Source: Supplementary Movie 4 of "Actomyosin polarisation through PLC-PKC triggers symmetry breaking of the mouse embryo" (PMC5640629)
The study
The authors ask how the cells (blastomeres) of the early mouse embryo acquire an apical and a basolateral side, and test the part played by phospholipase C (PLC), which cleaves the membrane lipid PIP2, and by protein kinase C, using inhibitors, injected mRNAs and light-activated proteins.

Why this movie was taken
It shows a living embryo in which PLC signalling is targeted genetically. mRNA for PLC-DN (the PH domain of PLCδ1 fused to red fluorescent Ruby), a construct that binds PIP2 and is meant to act as a dominant negative, was injected at the 2-cell stage. A companion movie shows a control embryo injected with Ruby mRNA alone. Left panel, labelled PLC-DN: red is the PLC-DN protein, shown as a maximum projection. Right panel: a grey image of the same embryo, apparently transmitted light (not explained in the caption). Filming runs from the 4-8 cell stage to the 8-16 cell stage, 20 min per frame; no clock is printed. Scale bar 15 µm.

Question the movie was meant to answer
How do cell shape, contacts between cells and cell division behave over this period in an embryo expressing PLC-DN?

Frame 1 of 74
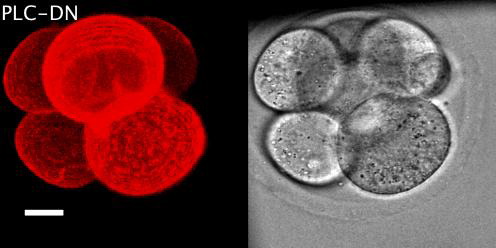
The blastomeres of this mouse embryo are between the 4- and 8-cell stages and have neither compacted nor visibly polarised. At least five can be made out, round and meeting over limited areas with deep clefts between them, inside a faintly visible zona pellucida. Two are clearly larger than the rest, probably 4-cell blastomeres yet to divide, since these divisions are normally asynchronous.

In normal embryos, 8-cell blastomeres flatten against each other through E-cadherin adhesion and cortical actomyosin tension (compaction), then each builds an outward-facing apical domain carrying Par proteins and PKC. PLC may feed into this: it cleaves membrane PIP2 into IP3 and diacylglycerol, and diacylglycerol activates conventional and novel PKCs. PLC-DN should bind PIP2 and may shield it from PLC, so the test is whether shape change, adhesion and division still proceed.

PLC-DN is already made and enriched at cell margins and where the two large cells meet, as expected for a PIP2-binding PH domain, although the brightest parts are at the limit of the display, so differences there cannot be read. The lower large cell has a speckled surface, possibly microvilli or PIP2-rich patches. The other cells look dimmer, through lower expression or greater depth, so the dose may be uneven.

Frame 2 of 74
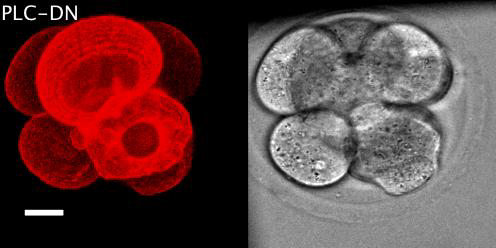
The lower large blastomere has most likely just divided, with its two daughters stacked in depth. Within 20 minutes its sphere of about 48 × 41 µm gives way to two outlines inside the same footprint: a bright, angular cell about 38 × 36 µm, and a dimmer lobe protruding from beneath it, probably the deeper sister. In transmitted light the smooth outline has also become angular. The bright cell carries a small bulge on the side facing its neighbour, as a relaxing cortex often does after cytokinesis. No furrow was caught, so a cortical contraction that uncovers a deeper cell is not fully excluded.

PLC-DN now rings a sharply defined dark disc about 13 µm wide. This may be the closed or closing furrow seen face-on, which a division along the viewing axis would give; a nucleus that excludes the fusion protein could look similar, but it is large for one rebuilt minutes ago. The surface speckles have gone, so they marked a transient state of that cortex.

The upper large cell has not divided, and the clefts remain deep, without compaction.

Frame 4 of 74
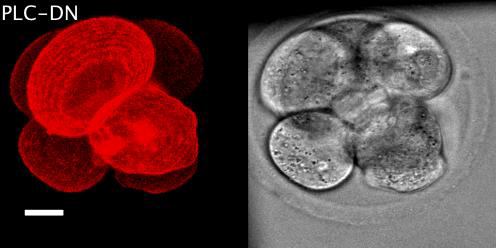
The probable new daughters are still remodelling their cortex after cytokinesis. The deeper one is the more disturbed: 20 minutes on, transmitted light shows it crumpled into lobes, and by 40 minutes it is still uneven. The bright one keeps an angular, wrinkled outline at 20 minutes and calms by 40, while the small bulge toward its neighbour shrinks until it is hard to trace. Blebs being drawn back as actomyosin reassembles beneath them would look like this.

The ringed dark disc vanished by the first 20 minutes, and bright PLC-DN patches now lie in its place within the cell's outline. If the ring was the furrow, this is probably PIP2-rich furrow membrane gathering at the new contact between the sisters; folded membrane or internal accumulations could also give it. The lobe beneath stays much dimmer, which fits a sister lying deeper, although unequal brightness leaves their kinship unproven.

The upper large cell remains undivided, and its border with the lower cell runs straighter, perhaps from local flattening. Clefts elsewhere persist, so the embryo has not compacted.

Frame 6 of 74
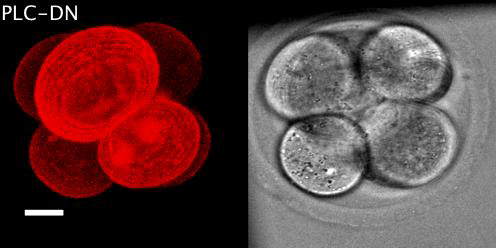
The lower bright blastomere finishes rounding up. By the first 20 minutes its corners have mostly gone, and by 40 it is a smooth oval, suggesting that its cortex has regained even tension. The dimmer cell behind it loses its lumpy outline over the same period in the transmitted-light view. Such paired recovery fits two daughters relaxing after cytokinesis, and the bright cell (about 39 × 34 µm) is now clearly smaller than its still undivided upper neighbour (about 48 × 44 µm). The missing furrow leaves the division inferred, not seen.

Two PLC-DN patches persist as the surface smooths, so transient folds of the outer membrane are a less likely explanation than contact membranes beneath or internal accumulations.

The upper large cell's dark centre partly fills with PLC-DN, possibly from nuclear envelope breakdown before mitosis, but a slight turn of the cell, or a thinly labelled cap coming into the scanned depth, could do this too. Deep clefts persist, without compaction.

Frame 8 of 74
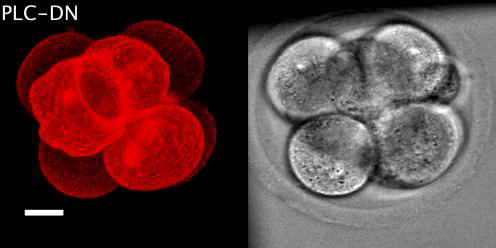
The large upper blastomere divides, the first clear cleavage here, so PLC-DN at this level did not block mitosis or cytokinesis in this cell. It is still one smooth, rounded cell at 20 minutes, with small PLC-DN patches in its dark centre; by 40 minutes two lobes have replaced it. The central patches fit the nuclear breakdown suggested earlier, but do not prove it. Furrowing fell between frames, so ring constriction took under 20 minutes.

An oval bright rim, roughly 15 × 24 µm, lies between the daughters. It is probably their new contact seen obliquely, though overlapping outlines in the projection could look similar. One daughter has a lobed, angular edge, as if its cortex is relaxing after cytokinesis. The lower bright cell looked much the same in frame 2, which strengthens the case that it had just divided then.

The lower cell stays smooth and keeps its PLC-DN patches. The dimmer cells remain rounded, with clefts between them, so compaction has not begun.

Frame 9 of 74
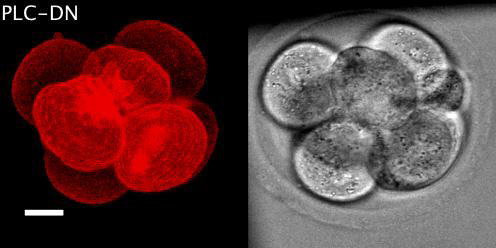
The two new daughters are still settling after cytokinesis and concentrate PLC-DN where they meet. The nearer one, lobed and angular 20 minutes ago, is for now more evenly rounded, while the farther one has a scalloped edge with folds radiating from the contact, so its cortex has not relaxed. Between them the dark oval has given way to an intense patch about 14 µm across, with finger-like extensions several micrometres long reaching over the farther daughter.

This is probably PIP2-rich membrane ruffled or folded around the closed furrow, or protrusions by which one sister spreads on the other; these frames cannot separate the two. In cultured human cells, PIP2 gathers at the cleavage furrow during cytokinesis, as reported by this same PLCδ1 PH domain (PMC6726632). Because a maximum projection does not sum layers, the patch more likely reflects a real local concentration than overlap, blur in depth aside.

In the lower bright cell, the patches now form an oblique band, which favours a contact membrane beneath it. Outer cells stay rounded with deep clefts, so compaction has not begun.

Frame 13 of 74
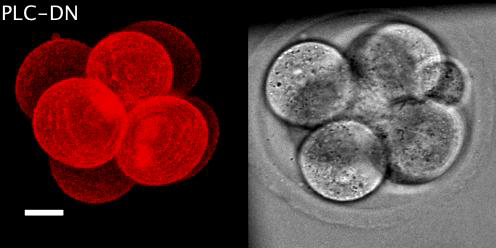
The farther daughter goes through a violent cortical upheaval and then recovers. Within 20 minutes it breaks up into rounded lobes, the largest about 20 µm across; by 40 minutes they have merged into one pear-shaped cell, and by 60 to 80 it is a smooth sphere about 34 µm wide. Large post-cytokinetic blebs, refilled as actomyosin regains even tension, would explain this, and the rejoining argues against lasting fragmentation. In the Ruby companion embryo, two 4-8-cell divisions leave smooth daughters in the first frame after cleavage, so PLC-DN may exaggerate the blebbing, though two divisions in one embryo are a thin comparison.

The nearer daughter also turns angular again at 20 minutes before rounding.

The PLC-DN fingers vanish within 20 minutes, and the patch settles into a smooth band along the border between the sisters, probably their contact membrane seen obliquely. The lower bright cell's similar band strengthens its reading as half of a sister pair.

At least seven blastomeres are now visible, all rounded with clefts, so compaction has not begun.

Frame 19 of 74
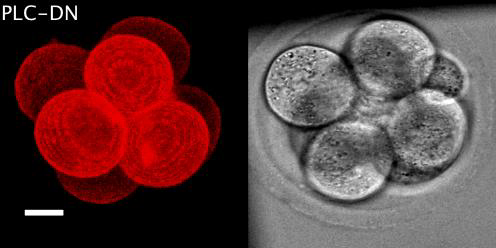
The blastomeres spend these two hours in a quiet stretch of the 8-cell stage. None divides, blebs or flattens, and all seven visible cells stay smooth spheres about 34 µm across, so the cortical upheaval does belong to the period around division. An eighth may be hidden.

The PLC-DN band between the new sisters narrows and fades gradually, and the neighbouring bright cell also loses its upper patch. The PIP2-rich membrane left from cytokinesis is probably spreading or being internalised, though slow turning of the contact could also weaken it. A dim central zone widens in the nearer sister, perhaps a growing nucleus or just its weakly labelled cap.

The dimmer cells match the four focused deeper in transmitted light, so depth explains part of their dimness. The small body beside them has no PLC-DN counterpart and is probably a polar body.

Deep clefts persist 3.5 hours after the observed division. Compaction normally comes later in this stage, so that is not yet a PLC-DN defect.

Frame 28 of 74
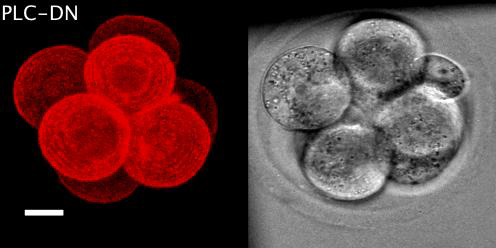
The embryo stays poised in the 8-cell stage for three more hours: no blastomere divides, and the seven visible cells keep nearly the same diameter, about 34-35 µm, with deep clefts between them. The observed sisters are now over six hours past division. The Ruby companion embryo was visibly flattening about five to seven hours after its last 4-8-cell cleavage, so PLC-DN may be delaying compaction, but timing varies between embryos.

PLC-DN keeps thinning from the old patch in the lower bright cell, the one that probably divided at the start, consistent with post-division membrane dispersing or turning out of view. The border between the observed sisters stays bright, so its concentration has levelled off and not vanished. No obvious PIP2-rich apical cap appears, although a projection could hide one.

The probable polar body changes abruptly late in the interval: it bulges to a point, then partly rounds, while its centre clears and its granules collect along one side. It is probably swelling as it degenerates, as polar bodies often do, rather than acting as a blastomere. The outer dim cell also loses contrast then, so a focus shift may contribute.

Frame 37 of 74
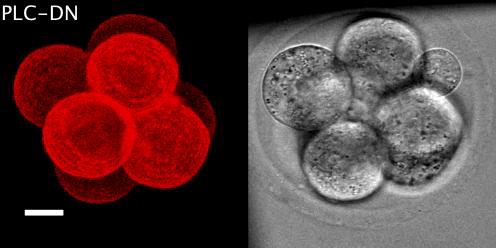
The embryo remains uncompacted in the 8-cell stage. Over these three hours no blastomere divides, contacts do not visibly widen, and the cells stay nearly spherical, about 35 µm across, with clefts between them. The observed sisters are now more than nine hours past division. The Ruby companion, filmed at the same interval, had largely flattened within about seven hours of its last 4-8-cell cleavage, so delayed or failed compaction is now the likelier reading. PLC-DN could cause it by limiting the PLC-to-PKC signal that promotes adhesion and cortical tension; stress from filming alone is less likely, though one embryo of each kind cannot exclude it.

PLC-DN still outlines cell margins and fills a wedge where the two bright cells nearest the polar body meet, so membrane PIP2 is probably still available there. It forms no stable outward cap. The concentric rings on each cell probably come from stacked optical sections, not cortical structure.

The probable polar body rounds into a smooth sphere about 16 µm wide early on, and its granules then spread out. It evidently did not burst, and this fits swelling or degeneration.

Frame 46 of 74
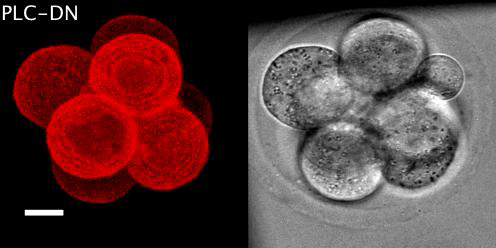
The embryo stays uncompacted and undivided for three more hours. The seven visible blastomeres remain near-spheres about 35 µm across, and their clefts stay as deep as before. The observed sisters are now over 12.5 hours past division, well beyond the five to seven hours in which the Ruby companion flattened. This makes a simple late start to compaction less likely and favours weak adhesion or too little cortical tension, probably from PLC-DN.

The cells still seem intact: PLC-DN keeps outlining smooth margins and the wedge between the bright cells, with no lysis or blebbing. The front bright cell's dim centre fluctuates and is fairly distinct at the end, but a nucleus or a dimly labelled cap could produce it, and no lasting outward PIP2-rich cap appears.

The lack of division is not yet a delay: in the study's companion movies the first 8-16-cell cleavage follows the last 4-8-cell cleavage by about 13 hours (DMSO) and 20 hours (Ruby). Because these cells never flattened, mitotic rounding may give little warning, so a furrow or renewed cortical upheaval would be the clearer sign of the next division.

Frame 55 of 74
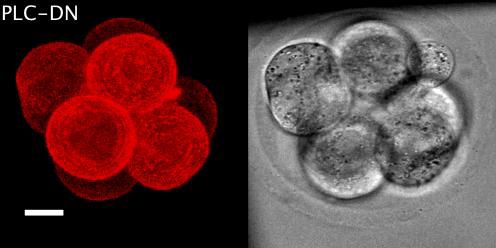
The embryo's long quiet stretch is ending: the outer dim blastomere beside the two front bright cells has left its spherical shape and may be entering division. It stays round for most of these three hours, then within the last 40 minutes becomes taller, about 36 µm against 33 µm before, with a flattened outer side in transmitted light. PLC-DN shows a slight kink on that side and a dim oblique band across the cell. Anaphase elongation or an early furrow would look like this, but a cortical contraction or bleb could too, and no separated daughters are visible.

The other cells stay round with open clefts, so nearly 16 hours after the observed division the embryo has still not compacted. In the last 40 minutes a short, intense PLC-DN spur forms at the wedge between two bright cells, pointing toward the dim cell behind. It may be PIP2-rich membrane folded or protruding at their contact, or a small fragment lodged there. The probable polar body persists, smaller and more coarsely granular, fitting degeneration.

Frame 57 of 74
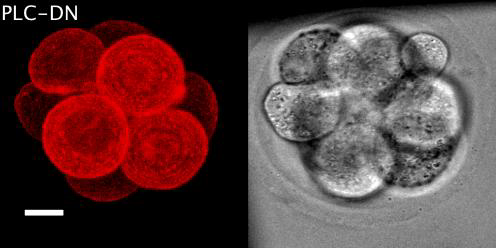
The outer dim blastomere divides, confirming that its lengthening and flattened side came from anaphase or an early furrow. Within 20 minutes two cells replace it in both views, so an 8-cell blastomere carrying PLC-DN can complete mitosis and cytokinesis although the embryo never compacted. This first 8-16-cell cleavage comes about 16 hours after the last observed 4-8-cell one, against about 13 hours in the DMSO companion and 20 in the Ruby companion. The cell cycle has therefore run on without the usual shape change and without evident delay. This cell's dose may be lower than in the bright cells.

PLC-DN is concentrated where the daughters meet, first as a broad patch and by 40 minutes as a narrower band. This repeats the earlier division and fits PIP2-rich furrow membrane settling into a new contact. Neither daughter breaks into large lobes, so violent blebbing does not accompany every division here. The nearer daughter is about 29 × 25 µm, as expected for halved volume, and both retain an outer surface.

The other blastomeres stay round, with clefts open.

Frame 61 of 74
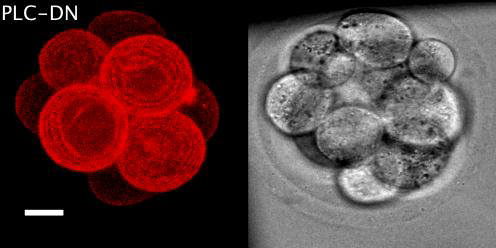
Division is spreading through the deeper blastomeres. In the last 20 minutes the lower deep cell gives way in transmitted light to two outlines, an oval one about 26 µm long nearer the embryo's centre and a bright one outside it. In PLC-DN its outer profile narrows from about 34 to 28 µm, which supports cleavage over a mere focus change; no furrow was caught. The upper deep cell has probably divided too: an oval, roughly 30 × 21 µm, now bulges outward, but its sister is not clearly resolved. The embryo thus enters the 8-16 cell transition uncompacted, with divisions spread over an hour or more.

The earlier daughters round up, and the PLC-DN band between them fades within about 40 minutes, so that PIP2-rich membrane is probably dispersing or turning away.

The three front bright cells, apparently with the highest dose, remain undivided. The dim disc in one is now about 21 µm across, large for a nucleus, favouring a weakly labelled cap.

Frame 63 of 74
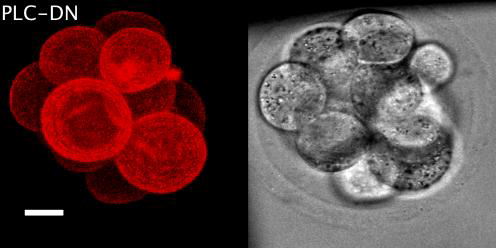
The upper of the three front bright blastomeres divides, so the apparently higher PLC-DN dose did not stop cleavage here either. At 20 minutes its round outline has turned angular, drawn to a corner on one side and faint toward its lower neighbour. By 40 minutes a smooth oval of about 28 × 25 µm replaces the 36 µm sphere, and a dimmer cell appears behind and below it, probably the sister. Its dimness fits a division tilted into the depth of the embryo, although an older deep cell could simply have been uncovered.

A broad PLC-DN patch lies on the bright daughter's side facing that cell, fitting PIP2-rich furrow or new contact membrane as in earlier divisions. No large blebs appear.

The small PLC-DN spur stands apart from the bright cell midway through, so it is probably a small fragment or another cell's protrusion and not a fold of that cell's contact.

The other two front cells remain undivided, about 35 µm wide, and the embryo stays uncompacted.

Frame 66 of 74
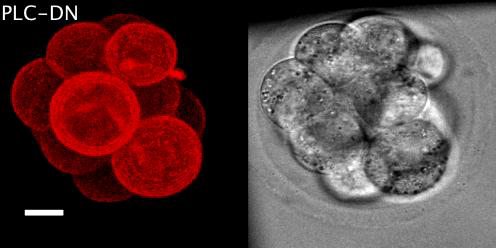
The newly cleaved front blastomere settles after cytokinesis while its two front neighbours stay undivided, near-spherical and about 35 µm wide. Its broad PLC-DN patch shrinks to a compact spot within 20 minutes and to a narrow band by an hour, the same course as after earlier divisions. PIP2-rich furrow membrane is probably dispersing or condensing into the new contact. A dim zone roughly 13 µm across now appears in this daughter, possibly its re-formed nucleus or a weakly labelled cap.

The deeper daughters crowd together: in transmitted light the outer cells round up and broaden, their inner borders blur and the clefts look shallower. They may be starting to adhere more widely, but focus and overlap could give the same look, and PLC-DN still shows notches between rounded outer margins. A lower deep cell also emerges beside the central front cell, so the blastomeres are shifting or the embryo is turning slightly. Convincing compaction is still absent.

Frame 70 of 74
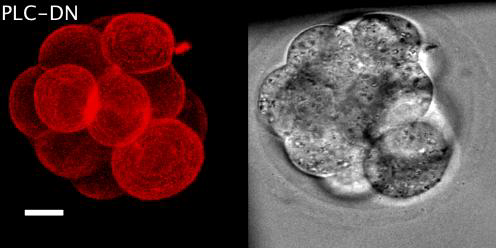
The central front blastomere divides in the last 20 minutes. It stays a near-sphere about 34-35 µm wide for the first hour, then two smooth daughters of about 25 × 26 and 24 × 29 µm replace it. Its dim zone had begun to break up under irregular PLC-DN patches, possibly from nuclear envelope breakdown or cortical rearrangement.

An intense PLC-DN band fills the daughters' border, again fitting PIP2-rich furrow membrane becoming a contact. Both daughters lie side by side on the embryo's surface, so this cleavage put no cell inside, and neither shows large blebs. The upper daughter loses its earlier PLC-DN spot.

The lower front cell remains undivided. At least eleven blastomeres are visible. Deeper borders blur further in transmitted light, perhaps from closer contact or shifting focus, but outer notches persist, without clear compaction.

The bright spur now stands clear of the cells and matches a small dark body in transmitted light, supporting a shed fragment.

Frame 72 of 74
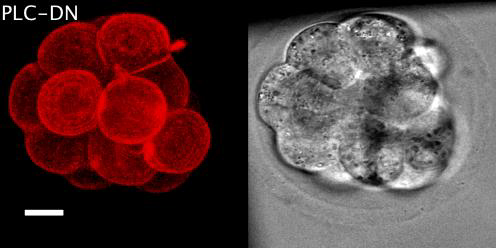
The last undivided front blastomere cleaves within 20 minutes, so all three brightest cells have now completed division despite their apparently high PLC-DN dose. Its 35 µm sphere gives way to an outer daughter about 25 µm across and a dimmer sister nearer the central front pair; both seem to retain outer surface. PLC-DN first forms a ragged, spiky border between them, then gathers into a compact spot with fine strands toward the sister, probably PIP2-rich furrow membrane condensing at the new contact. The earlier pair's band thins over the same 40 minutes, repeating the usual course.

The daughters stay round and separated by notches. Clefts among the upper deep cells also sharpen again in transmitted light, which weakens my suggestion of widening adhesion: focus was the likelier cause.

A straight PLC-DN line about 18 µm long now runs from the front cells' junction to the corner of the upper daughter beside the supposed shed fragment. Because that cell's curved lower edge flattens into it over these 40 minutes, it is most likely the cell's own edge pulled straight against its neighbours, though a membrane tether lying along the edge cannot be excluded.

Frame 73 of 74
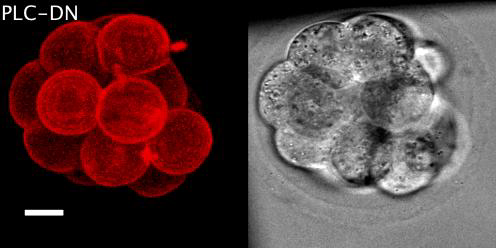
The last-cleaved sisters are re-rounding after cytokinesis. Within 20 minutes the dimmer sister becomes a clearly outlined, nearly round cell about 26 µm wide, close in size to its outer partner, which supports a roughly equal division with both daughters at the surface. The PLC-DN spot between them persists as a small irregular cluster, so their PIP2-rich membrane has not yet dispersed, whereas the central front pair's border is now only a thin line.

The deep cell beneath them bulges farther outward in both views, deepening the notch beside it. It is probably being displaced by its rounding neighbours, or rounding itself; either way, the cells are not being drawn into a smooth, compacted surface.

The PLC-DN line is still present but fainter and slightly bowed, running from the stub at the front cells' junction along the lower rim of the upper daughter. Bowing back into that cell's outline fits an edge losing tension as the cells shift; nothing shows a tether snapping. The outer fragment stays in place beside the upper cell.

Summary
Blastomeres in this PLC-DN embryo keep dividing, but their contacts do not visibly reorganise. One large bright blastomere most likely divides by 0.3 h, and its large neighbour clearly cleaves by 2.3 h. PLC-DN, which binds PIP2, gathers where the sisters meet, with finger-like extensions at 2.7 h. One daughter breaks into large lobes at 3 h, then becomes a smooth sphere by 4 h, probably as its actomyosin cortex regains even tension.

From about 4 to 17.5 h the 8-cell-stage blastomeres stay near-spherical, about 35 µm wide, with deep clefts and no divisions. Normally, adhesion and cortical tension would flatten cells together and outward-facing apical domains would form; this embryo shows no convincing compaction or stable PLC-DN cap. The Ruby companion flattens about 5-7 h after its last 4-8-cell cleavage.

Division resumes by 18.3 h in an outer dim cell, spreads through deeper cells around 20 h, and reaches the three brightest cells between about 20.5 and 23.3 h. Each resolved division produces round daughters and a PLC-DN-rich border that usually narrows or fades. At 24 h notches still separate the cells.

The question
Largely answered for this embryo. Cells expressing PLC-DN stay rounded with limited contacts through the long 8-cell stage (frames 13-55), and their daughters remain notched in frame 73. Blurred inner borders in late transmitted light leave some closer contact possible. Mitosis and cytokinesis proceed asynchronously (frames 8, 56, 63, 70 and 71), so failed compaction does not reflect a block of division.

The Ruby embryo, filmed at the same interval, compacts, which argues against imaging stress alone; an embryo treated with the PLC inhibitor U73122 also stays rounded and divides. Both fit PLC being needed for compaction in mouse. Limits remain: one embryo of each kind, Ruby alone does not control for covering PIP2 from its other partners, and PLC activity, PKC, E-cadherin and apical proteins are not measured, so missing caps do not prove failed polarity. In human embryos, reducing PLC impaired polarity but not compaction (PMC8514238), so the link may differ between species.

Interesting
1. New sister borders concentrate PLC-DN, then usually lose some or all of it (frames 9-19, 57-61, 70-73). PIP2-rich furrow membrane may be dispersed or internalised; PIP2 gathers at furrows in cultured human cells (PMC6726632). The recurrence is clear; local PIP2 enrichment is probable, since folded membrane could look similar. Co-imaging a plain membrane marker and a low-dose PIP2 sensor in three dimensions would separate these.

2. The division clock runs on without compaction. From the last 4-8-cell cleavage to the first 8-16-cell one takes about 16 h here, 13 h in the DMSO companion, 16 h with U73122 and 20 h in the Ruby companion. There is thus no sign that PLC-DN slows the cycle, although the brightest cells divide last, about 18 to 23 h after their own births. With one embryo each, a modest effect could be hidden; mosaics with nuclear markers and measured dose would test it.

3. Violent lobing follows 4-8-cell divisions here (frame 10, and the deeper cell in frames 3-4) but not the resolved 8-16-cell ones, nor two 4-8-cell divisions in the Ruby companion. PLC-DN, by covering PIP2 that anchors cortex to membrane, might loosen the cortex of large cells. The contrast rests on few cells; myosin imaging and tension measurements in PLC-DN and control embryos would test it.

